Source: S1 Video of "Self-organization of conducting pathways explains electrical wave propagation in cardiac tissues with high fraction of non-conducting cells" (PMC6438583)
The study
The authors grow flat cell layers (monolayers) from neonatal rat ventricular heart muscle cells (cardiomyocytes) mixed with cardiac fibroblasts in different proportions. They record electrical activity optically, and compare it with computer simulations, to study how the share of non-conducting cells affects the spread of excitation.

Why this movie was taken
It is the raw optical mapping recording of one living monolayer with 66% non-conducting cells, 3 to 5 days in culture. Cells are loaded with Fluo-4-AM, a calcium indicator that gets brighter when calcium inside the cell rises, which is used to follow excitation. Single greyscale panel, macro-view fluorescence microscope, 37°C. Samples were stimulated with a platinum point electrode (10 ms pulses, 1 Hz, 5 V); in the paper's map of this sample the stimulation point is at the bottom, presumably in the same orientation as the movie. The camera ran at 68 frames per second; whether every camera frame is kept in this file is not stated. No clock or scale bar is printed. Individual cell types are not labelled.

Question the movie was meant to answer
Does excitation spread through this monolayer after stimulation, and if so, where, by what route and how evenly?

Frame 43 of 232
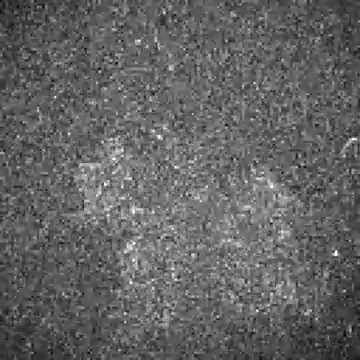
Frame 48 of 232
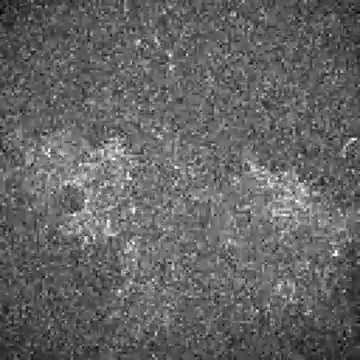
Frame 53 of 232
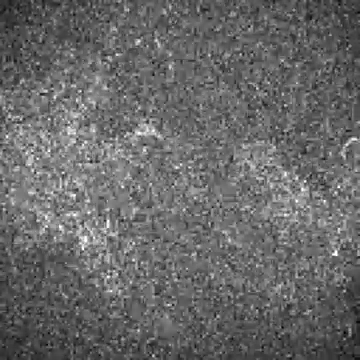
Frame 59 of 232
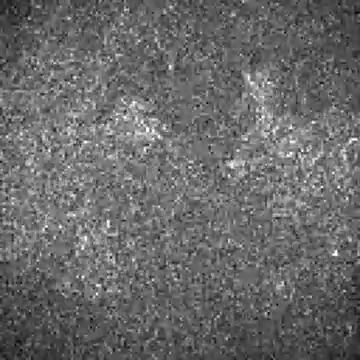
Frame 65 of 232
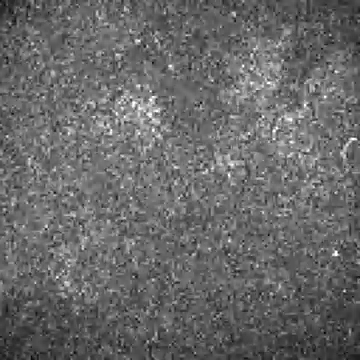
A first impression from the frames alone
A slow wave completes almost a full loop and stops on both beats at a border that also blocks from the other side. Seen: a weak front leaves the left flank, rounds the near-left corner (about 73-77 and 187-190), runs along the stimulated edge and dies beside the entry region (85-95 and 198-216). The entry-region cells on the other side fired over 50 frames earlier and their calcium is near baseline. Early excitation did not cross that border outward either. Inference: recovered tissue and a two-way stop favour a structural gap in coupling over refractoriness. The sheet appears to hold most of a reentry circuit, with this line as the missing link. One conducting bridge might be enough to turn a paced beat into a sustained one.

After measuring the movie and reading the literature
Late heart-cell wave stops at two-way gap
In one patchy heart-cell sheet, on both of the two beats filmed, a late wave curls back toward its starting area and stops at a stretch of border about 2 mm long that the early wave had not crossed the other way; the cells beyond had apparently had time to recover, so missing cell connections explain the stop better than tired cells do.

What could not be tested comes first: there is no stain or voltage signal for this dish, one living recording, two beats, one route. The cause of the stop is therefore inferred.

The sheet is a patchy network of heart muscle cells in which excitation has to find routes. On both beats the bottom centre fires first. Excitation escapes at the upper left, spreads down the left flank (frames 49 and 167), reaches the near-left corner (76 and 192) and turns right along the stimulated side, slowly and weakly: about 3 px per frame against 7-9 in the entry core and mid-left flank. Other parts are slow too, at 4-5.

The wave ends at x=110-115 at frames 90 and 205. Just to the right, cells had fired about 50-60 frames earlier. Their best late step is +0.4 and -1.0 grey levels, against 14.7 and 17.8 for their own beats. The early wave is equally absent on the left: +2.2 and +1.3, against 13.7 and 16.9. All four values are within quiet-time noise. So 4 of 4 tests, two directions on 2 of 2 beats, show no crossing.

Three limits matter. The test holds only at about y305-345, roughly 2 mm; higher up the two sides fire 7-23 frames apart and refractoriness cannot be excluded. Single rows are noisy enough to hide a tiny leak. The late wave also reaches the lower image edge, so its end is known only within view.

Within that stretch a fixed gap in coupling is the best account (0.8). Unrecovered tissue is unlikely because far-side calcium is near rest, though calcium is not voltage. A bridge too weak in both directions remains possible. That one bridge would sustain reentry is conjecture: the bottom edge fires again about 24 frames after the wave arrives, and only 1 of the paper's 6 large virtual samples was arrhythmogenic.

The source paper plots most of the pattern: Fig 1a draws the left-flank path, the late corner and block lines on the left border, mostly just above this stretch. Its simulated map in Fig 6a shows a late returning region fenced by block lines, and Fig 8 a returning wave blocked by unrecovered tissue before reentry. It does not remark on the second beat, the return along the edge or the two-way stop. Full block near the percolation threshold is known from models. This is a sound but ordinary living case.

Timing stays open: beats recur every 109-121 frames depending on place, matching neither 1 s nor 2 s at 68 fps. Dropped frames may explain this (inference).

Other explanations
1. Refractory entry cells. For: calcium is not voltage. Against: fired about 50-60 frames earlier (0.7-0.9 s if all 68 fps frames are kept) and calcium near rest. 0.05.
2. Source-sink failure at a thin living bridge. For: late wave is slow and weak; the paper's simulated 'diode' works this way. Against: the strong early wave also fails outward, so a plain one-way diode is not supported; a bridge too weak both ways is not excluded. 0.13.
3. Early outward failure is only apparent because the other front arrives soon. Holds as a possibility at y205-295 (7-23 frames); excluded at y305-335 (49-61 frames).
4. Codec or filtering artefact: positive controls visible, both beats, raw unsmoothed averages agree. 0.02.
5. The wave continues below the image: not excluded, and compatible with the gap.

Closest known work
Nearest: PMC6438583 (opened, the source). Same: this recording mapped, with left-border block lines and the late corner; simulated late returning wave against block lines (Fig 6a); simulated returning wave blocked, then reentry through a one-way junction (Fig 8), 'many bi-directional blocks'. Differs: in Fig 8 the first returning wave is blocked by tissue not yet recovered. Left as new: a measured two-way stop with apparently recovered tissue on 2 of 2 beats in the living dish.
PMC5119821 (passages opened): simulated fibrosis near the percolation threshold; strong mismatch gives full rather than one-way block. Same principle, no living recording.
PMC5554264 (passages opened): same group and imaging method; activation maps only in the passages read.
PMC5644204 (opened with keywords, no match): gives nothing either way.
PMC6610482, PMC4533242 (search openings only): geometry-related conduction disturbance; line of block.

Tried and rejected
Late response in the entry strip by before/after means, template regression and step test: none. The template test for beat 2 ends with start frame 199, so it only just reaches the arrival; the step test of a check covers it fully. Two-way stop along the whole left border: only y305-345 qualifies. Row-by-row leak test: too noisy to exclude a tiny leak. Next beat triggered by the late wave: cannot be decided. Beat 1 has an extra early focus near (200,225) at frames 17-23, before the wave from the bottom arrives, absent in beat 2; so the two beats do not begin identically.

